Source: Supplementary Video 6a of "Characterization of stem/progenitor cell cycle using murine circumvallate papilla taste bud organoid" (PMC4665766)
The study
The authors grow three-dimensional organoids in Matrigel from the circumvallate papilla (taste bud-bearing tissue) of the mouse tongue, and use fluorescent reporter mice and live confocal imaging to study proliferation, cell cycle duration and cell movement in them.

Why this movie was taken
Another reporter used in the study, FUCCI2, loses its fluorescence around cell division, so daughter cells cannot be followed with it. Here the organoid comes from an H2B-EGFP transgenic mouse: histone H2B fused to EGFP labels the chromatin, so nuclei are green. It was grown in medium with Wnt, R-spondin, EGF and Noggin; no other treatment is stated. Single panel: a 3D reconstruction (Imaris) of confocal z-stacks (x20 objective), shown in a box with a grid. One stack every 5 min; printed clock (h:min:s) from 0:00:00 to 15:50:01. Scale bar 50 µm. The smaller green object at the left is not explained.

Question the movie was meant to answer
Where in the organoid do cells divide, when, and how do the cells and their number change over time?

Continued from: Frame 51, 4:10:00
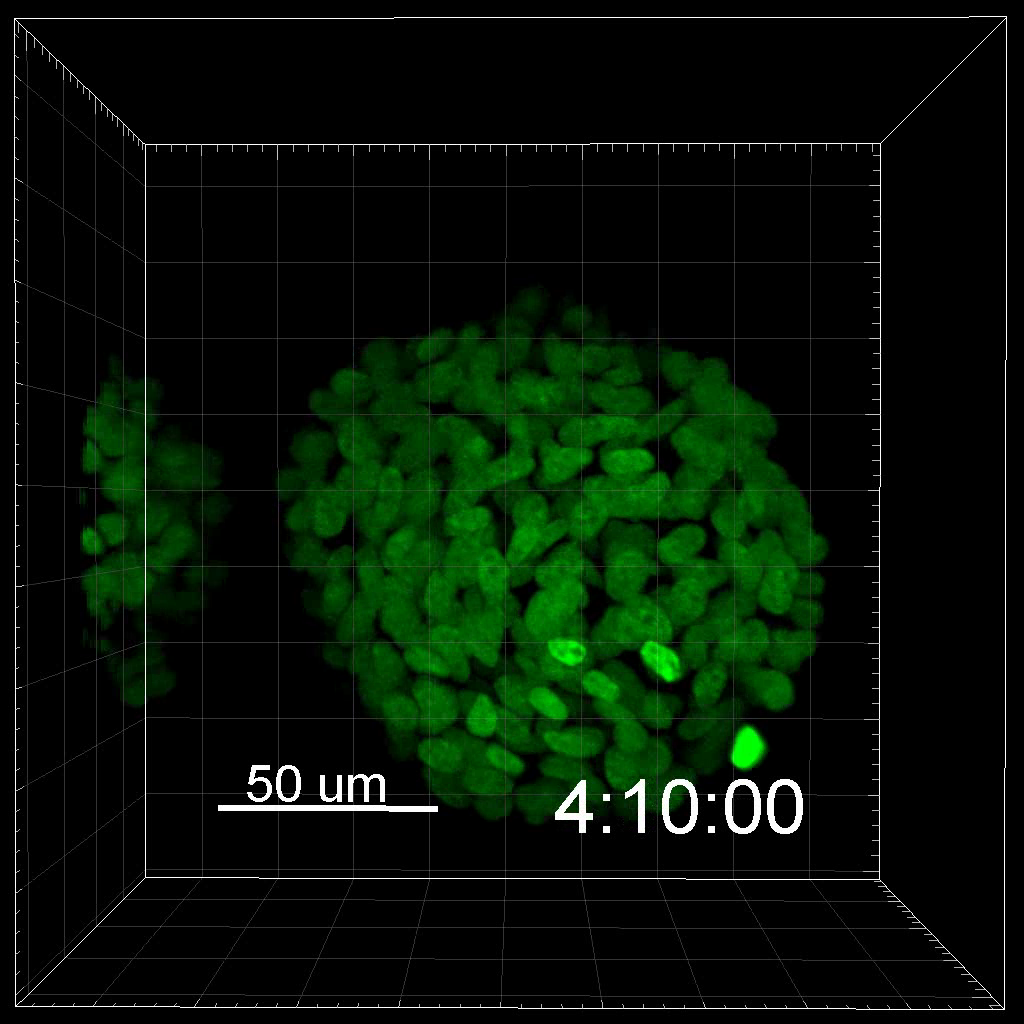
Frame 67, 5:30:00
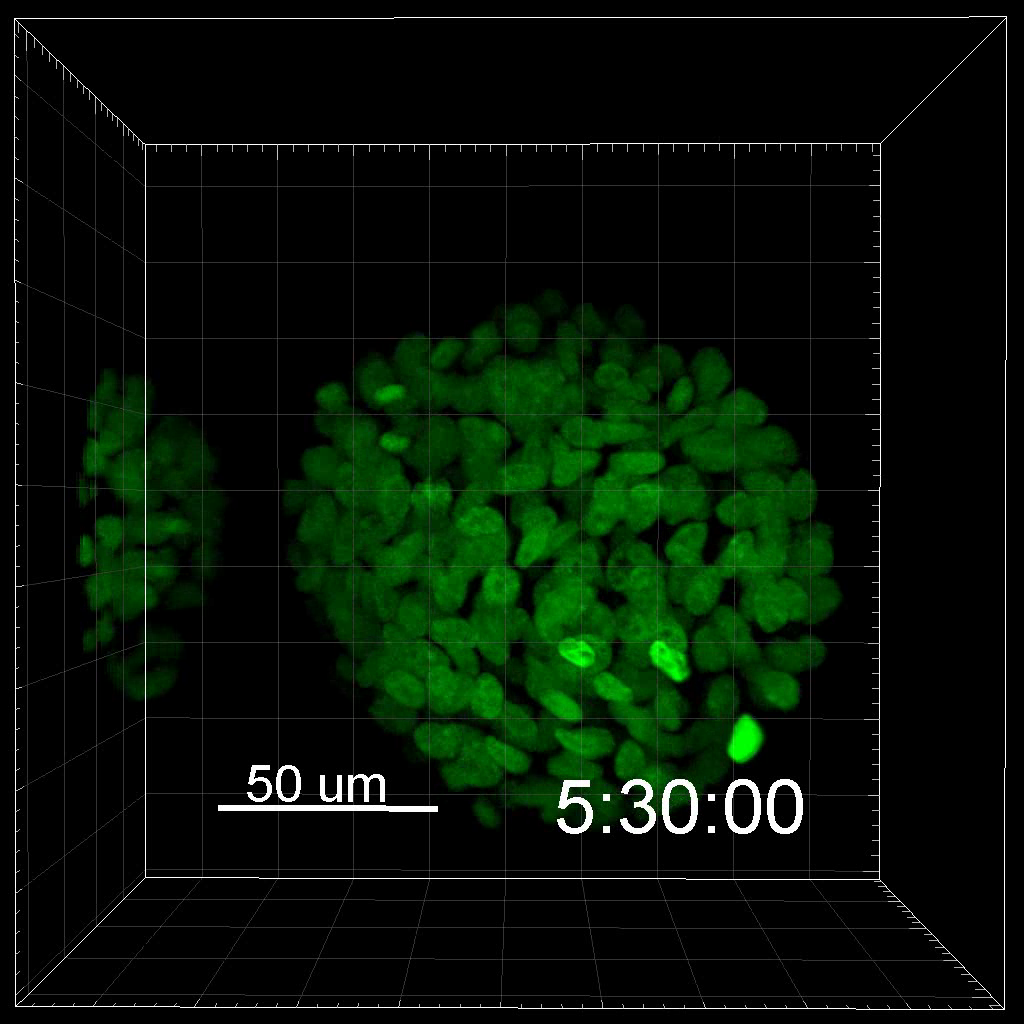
Progenitors keep dividing, now mostly in the upper part of the organoid, where three cells separate their chromosomes within about 30 minutes. At the rim on the side facing the smaller organoid, one cell's chromatin breaks into threads by 4:35:00 and is clumped at 4:45:00. Two bodies lie about 9 µm apart at 4:50:00 and 13 µm apart at 4:55:00. Its outer daughter can be followed as a compact nucleus at the surface past 5:05:00.

On the opposite upper side, a nucleus with a sharply lined border at 4:50:00, probably prophase, is in clumps by 5:00:00. At 5:05:00 its sister sets lie about 8 µm apart, and 12 µm at 5:10:00. One rounds into an oval daughter nucleus over the next 15 minutes.

Close to the first pair, a third cell is coarsely textured at 5:05:00 and forms a bar at 5:15:00, a metaphase plate. Its sisters begin to part at 5:20:00 and lie roughly 11 µm apart by 5:25:00. Below it, another cell's chromatin looks clumped and spiky at 5:30:00, suggesting prometaphase.

In the smaller organoid, a bar present from 5:00:00 splits by 5:15:00 into two, 11 µm apart at 5:20:00, so both organoids are proliferating. The clustering could reflect related cells or chance, and the projection still favours near-surface cells. The organoid is hardly larger, and the bright edge nucleus remains undivided.

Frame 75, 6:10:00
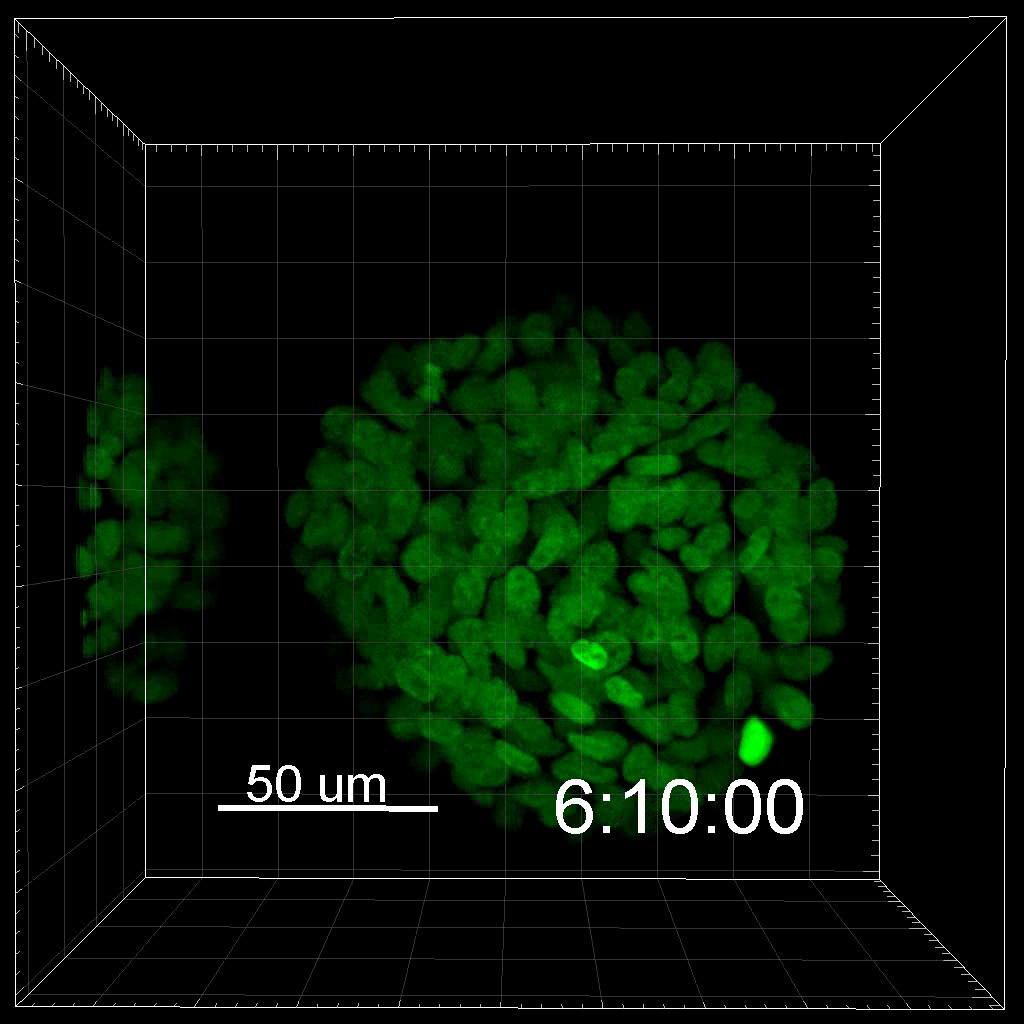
A cell in this organoid has probably died while its neighbours keep dividing. One of the two brightest nuclei away from the rim still has its bright, mottled chromatin at 5:45:00, dims in place by 5:50:00, and is a faint remnant at 5:55:00 that cannot be found by 6:05:00. Photobleaching is unlikely, because its equally bright partner persists. Nuclear rupture with loss of chromatin and histones would fit, although movement out of the imaged volume can't be excluded. My interphase reading of that nucleus is now doubtful.

The spiky cell was further along than I suggested: two compact bodies lie about 8 µm apart at 5:35:00, so it was probably near metaphase. Above the vanished nucleus, another cell's ring-like nucleus gives way to two bars at 5:45:00, about 10 µm apart and then 12–13 µm, which is anaphase. Both fade as their chromatin decondenses.

At 6:10:00 a compact patch near the upper rim may be the next mitosis. The edge nucleus is unchanged.

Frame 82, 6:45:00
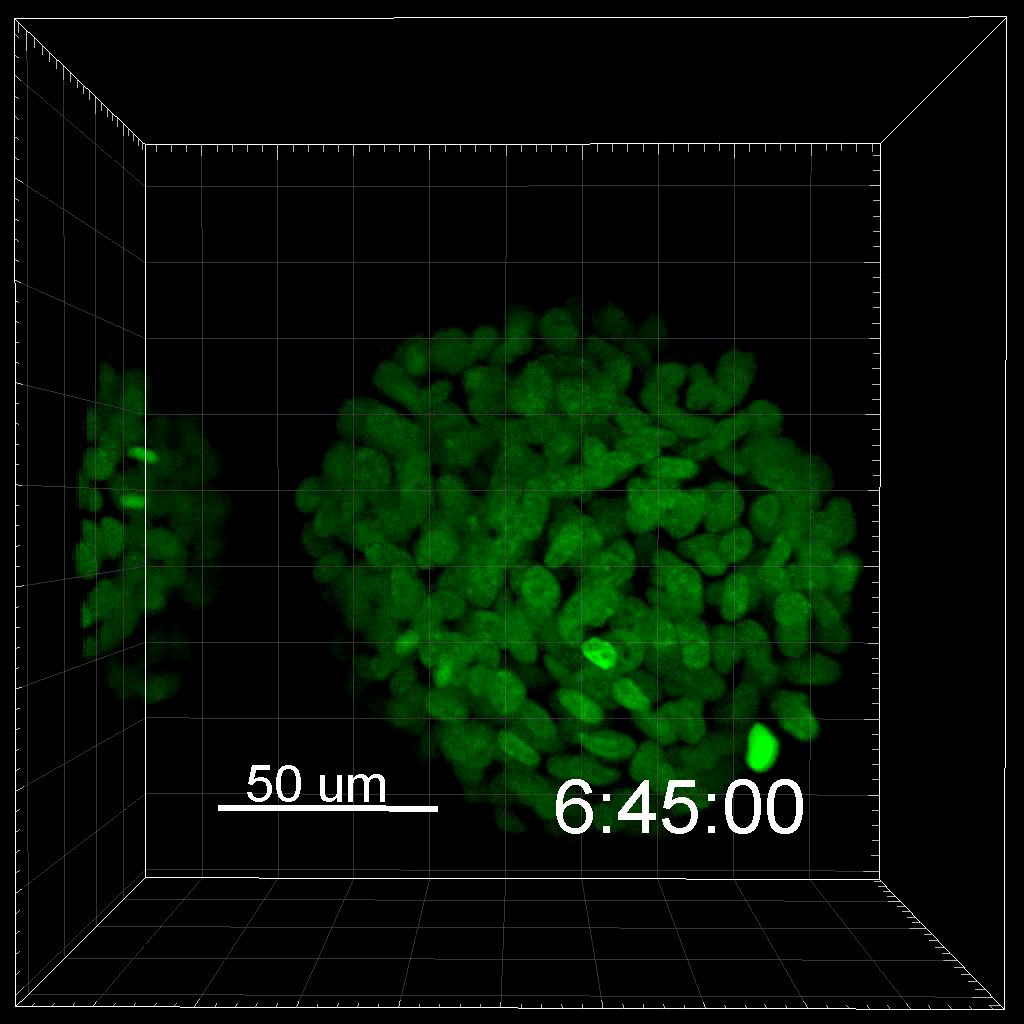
Progenitors in both organoids are separating chromosomes, and one lower-flank cell shows nearly the whole of mitosis. Its large nucleus has a sharper, more granular border at 6:15:00, probably prophase. The chromatin breaks into thick clumps by 6:20:00 and is a rosette at 6:30:00, as expected in prometaphase. At 6:35:00 two compact bodies lie about 10 µm apart, so first clumps to anaphase took about 15 minutes. Both are still visible but less sharp at 6:45:00, fitting early decondensation.

The patch near the upper rim was indeed mitotic: by 6:20:00 two bodies lie about 13 µm apart, and they soon fade. A cell on the adjacent flank condenses into clumps by 6:15:00 and forms a rosette at 6:25:00. At 6:35:00 it holds two adjoining bodies only about 5 µm apart, which is probably anaphase with the spindle tilted toward the viewer.

In the smaller organoid, a bar at 6:35:00, probably a metaphase plate, is followed by two parallel bars about 11 µm apart at 6:45:00. This is clear anaphase, so proliferation continues there too. The bright edge nucleus and the surviving bright partner remain undivided.

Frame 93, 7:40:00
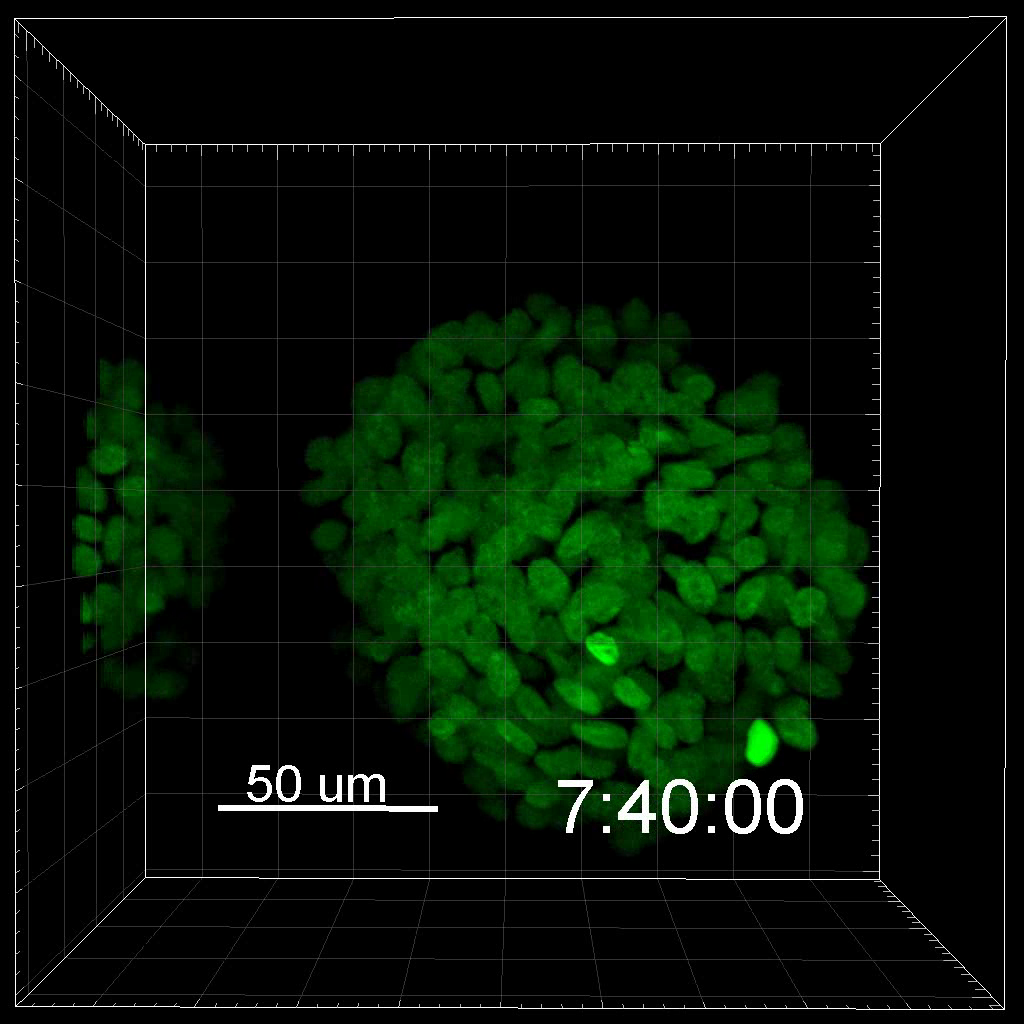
Progenitors keep cycling, and several divisions overlap. A lower-flank cell, next to the pair that divided around 6:35:00, shows a grainy, outlined border at 7:05:00, probably prophase, and coarse clumps by 7:10:00. At 7:20:00 the clumps form a round cluster about 10 µm across, as expected in prometaphase. By 7:30:00 the chromatin has become two adjoining bodies about 7 µm apart, probably sister sets seen obliquely, and both are fainter at 7:40:00.

On the opposite flank, another cell leaves two traceable daughters. A compact patch at 7:15:00 gives way to two parallel bars about 6–7 µm apart at 7:25:00. These stay side by side as they round up into paired nuclei by 7:40:00, so this progenitor has produced two neighbouring cells.

Toward the top, two compact bodies lie about 11 µm apart at 7:05:00 and soon fade, probably sister chromosome sets in anaphase. In the upper half, a granular patch at 7:30:00 is becoming two short bars about 7 µm apart at 7:40:00, which suggests that its sisters have just begun to part.

In the smaller organoid, the sharp anaphase bars are gone within 10–20 minutes. Two oval nuclei now lie close to those sites, probably the re-formed daughters, although crowding prevents certain tracking. The bright edge nucleus and the other surviving bright nucleus still haven't divided.

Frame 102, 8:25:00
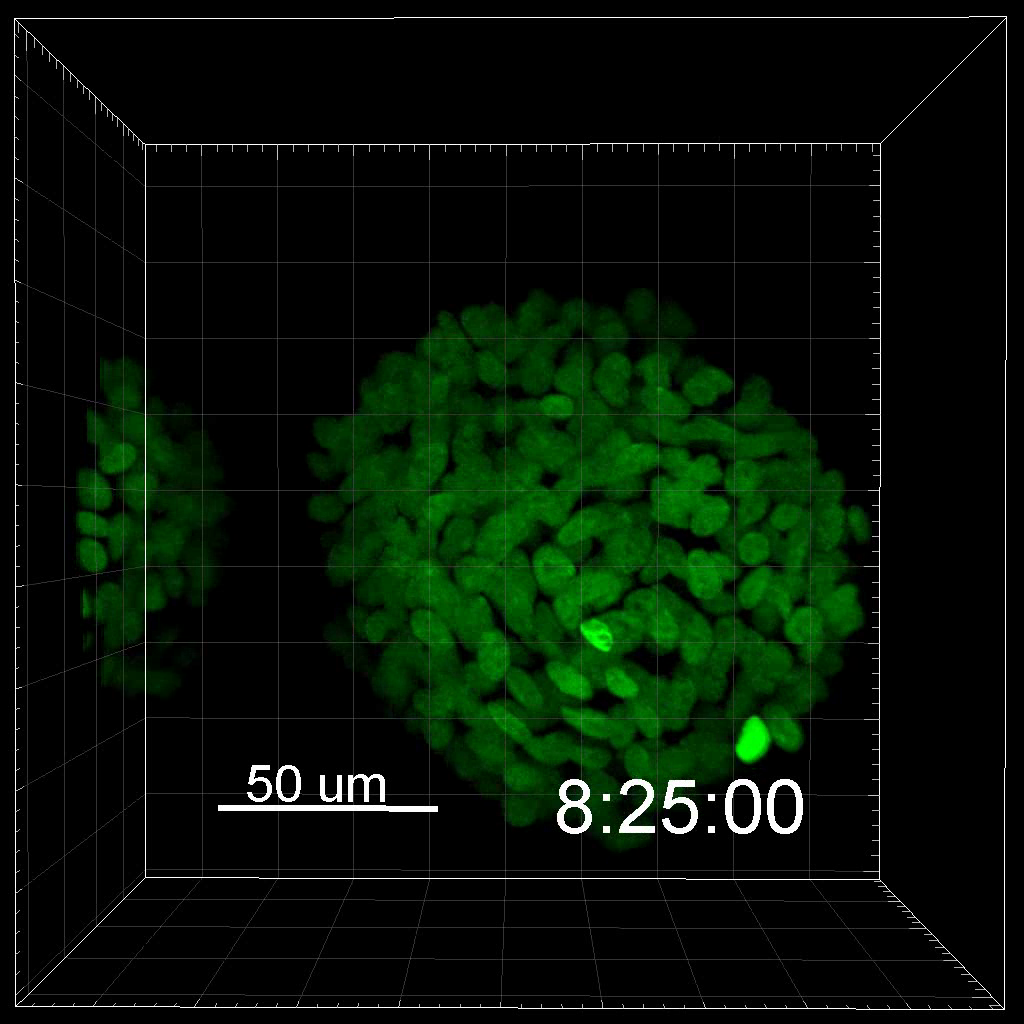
Progenitors go on dividing, and one cell in the upper part of the organoid, just inside the rim, gives an unusually clean anaphase. At 8:00:00 its chromatin is a clumped, elongated patch, probably chromosomes at or nearing the metaphase plate. By 8:10:00 two short, parallel bars lie about 13 µm apart on either side of that site, so the spindle has separated the sister chromatids within ten minutes. Both bars are faint by 8:20:00 and merge into the interphase background by 8:25:00, fitting rapid decondensation in two daughter nuclei.

The granular patch in the upper half was also a dividing cell: its two bars lie about 11 µm apart at 7:45:00 and 13 µm at 7:50:00, centred on the earlier site, then fade. At the rim on the side away from the smaller organoid, clumped chromatin at 8:00:00 becomes two bodies about 7 µm apart at 8:10:00 and 12 µm at 8:15:00. Their axis runs along the rim, and one daughter remains as an oval surface nucleus.

No new mitosis stands out in the smaller organoid. Over these 45 minutes the main organoid stays about 125–130 µm across, so the new cells add no measurable width. The bright edge nucleus and its mottled counterpart persist undivided.

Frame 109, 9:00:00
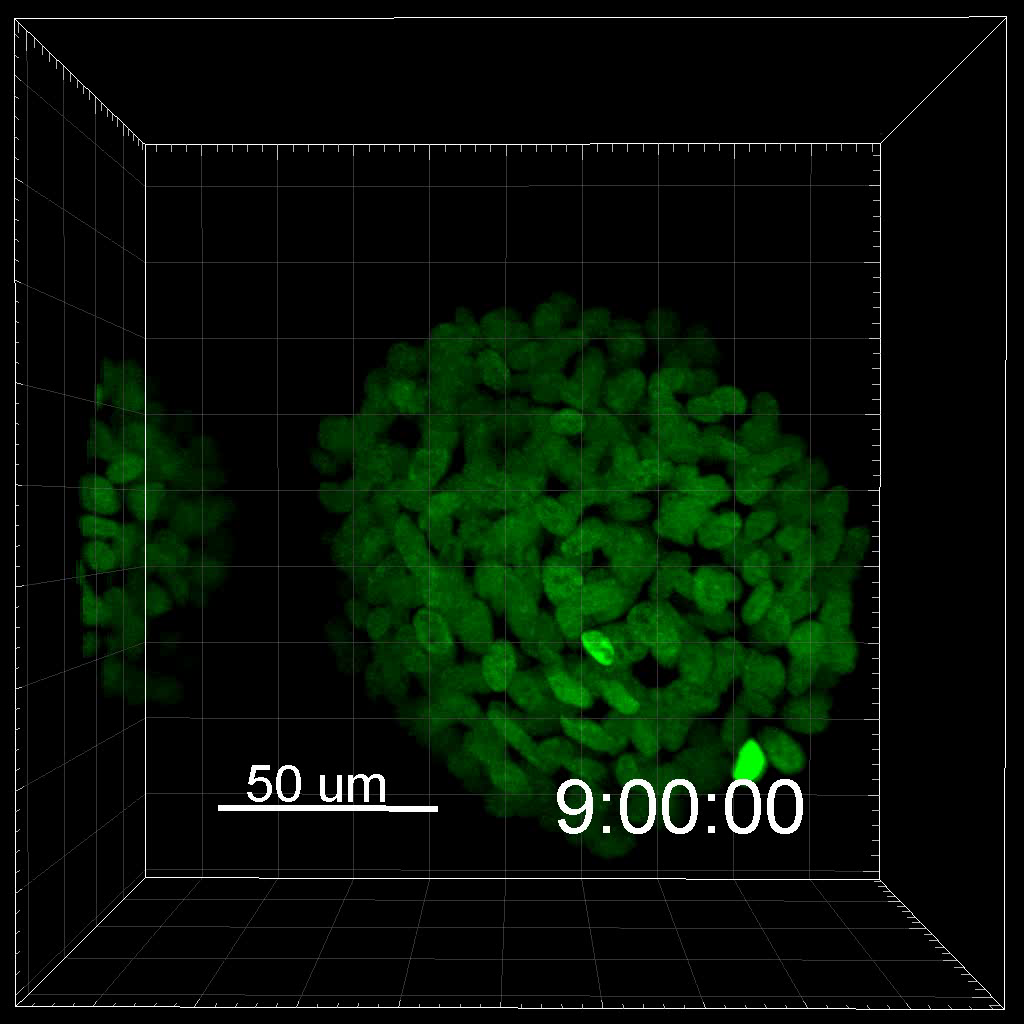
A progenitor near the upper flank, just inside the rim, probably enters mitosis. Its chromatin first stands out as a coarse, granular cluster at 8:45:00, is still clumped at 8:55:00, and by 9:00:00 has become a smaller, smoother patch, as expected for chromosomes gathering on a metaphase plate. It could also be one sister set just after separation, because no partner is clear yet. Lower on the same side, a large nucleus now has a sharper, mottled border, possibly early prophase; chromosome threads would confirm this.

The organoid also turns slightly as a unit. Cells on the flank bearing the bright edge nucleus shift about 3–5 µm, those on the opposite flank hardly move, and neighbours stay together. Whether cell forces or settling of the Matrigel drive this is unclear. A dark space about 10 µm wide opens near the mottled bright nucleus, perhaps label-free cytoplasm or a small lumen. Both bright nuclei remain undivided.

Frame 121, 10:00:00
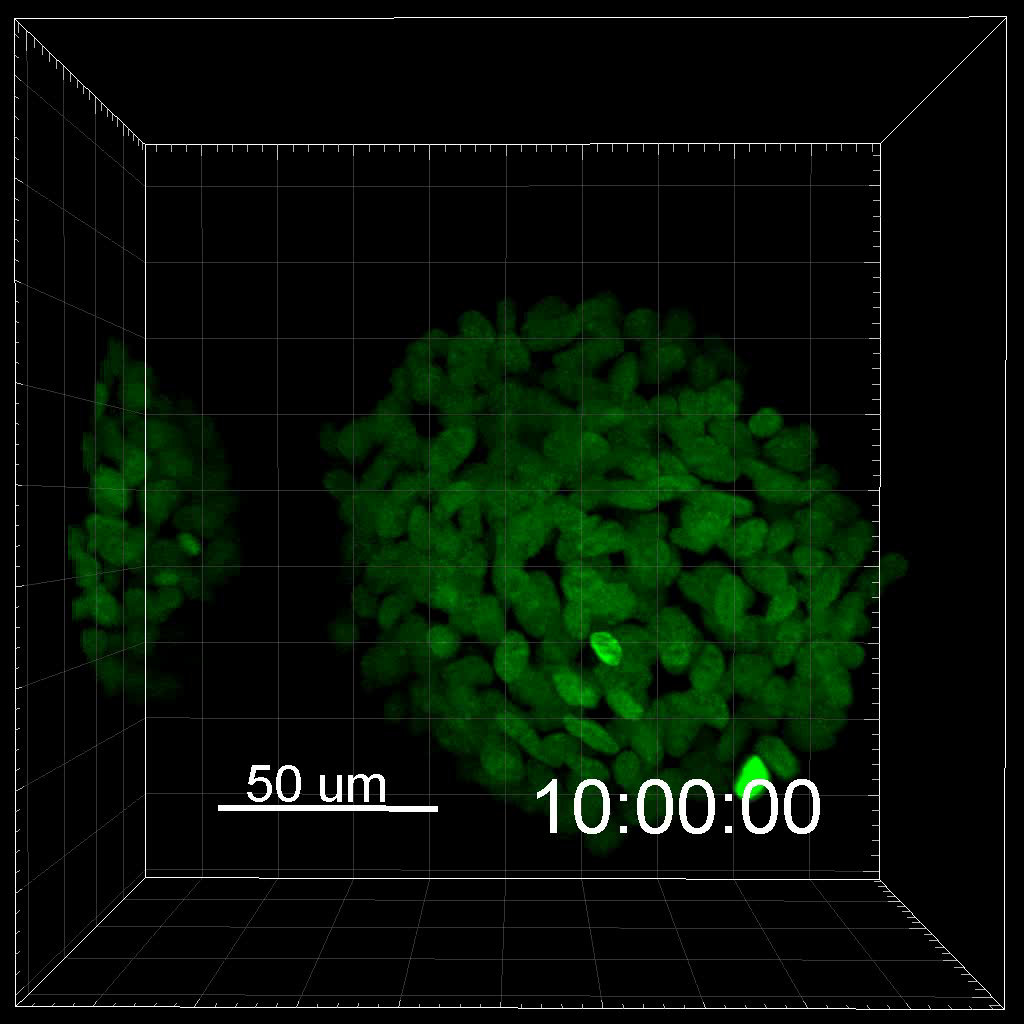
The lower-flank cell suspected of early prophase divides, confirming that reading. Its chromatin still lines a sharp nuclear border at 9:10:00, then breaks into clumps by 9:15:00, as expected in prometaphase, and lies in a band by 9:25:00. At 9:30:00 two parallel bars lie about 8 µm apart, widening to 13 µm by 9:35:00 as the spindle separates the sister chromatids. Clumps to anaphase therefore took about 15 minutes. Both sets become rounder and dimmer by 9:50:00, probably decondensing in daughter nuclei; by 10:00:00 only the lower is readily recognised. The spindle lies roughly parallel to the nearby rim, which would keep both daughters at similar depth.

Two more cells divide. The upper-flank patch becomes two adjoining bodies about 5 µm apart at 9:05:00, probably sisters seen obliquely, and one regains a mottled, interphase look by 9:45:00. In the upper half, a granular nucleus at 9:35:00 gives way to two short bars about 9 µm apart at 9:40:00 and 11–12 µm at 9:45:00.

In the smaller organoid, a broad bar at 9:55:00, probably a metaphase plate, is replaced at 10:00:00 by two bars about 9 µm apart, so it has entered anaphase.

On the opposite rim, a nucleus now protrudes beyond the surface; extrusion, outward movement or organoid rotation could explain it. Both bright nuclei persist undivided.

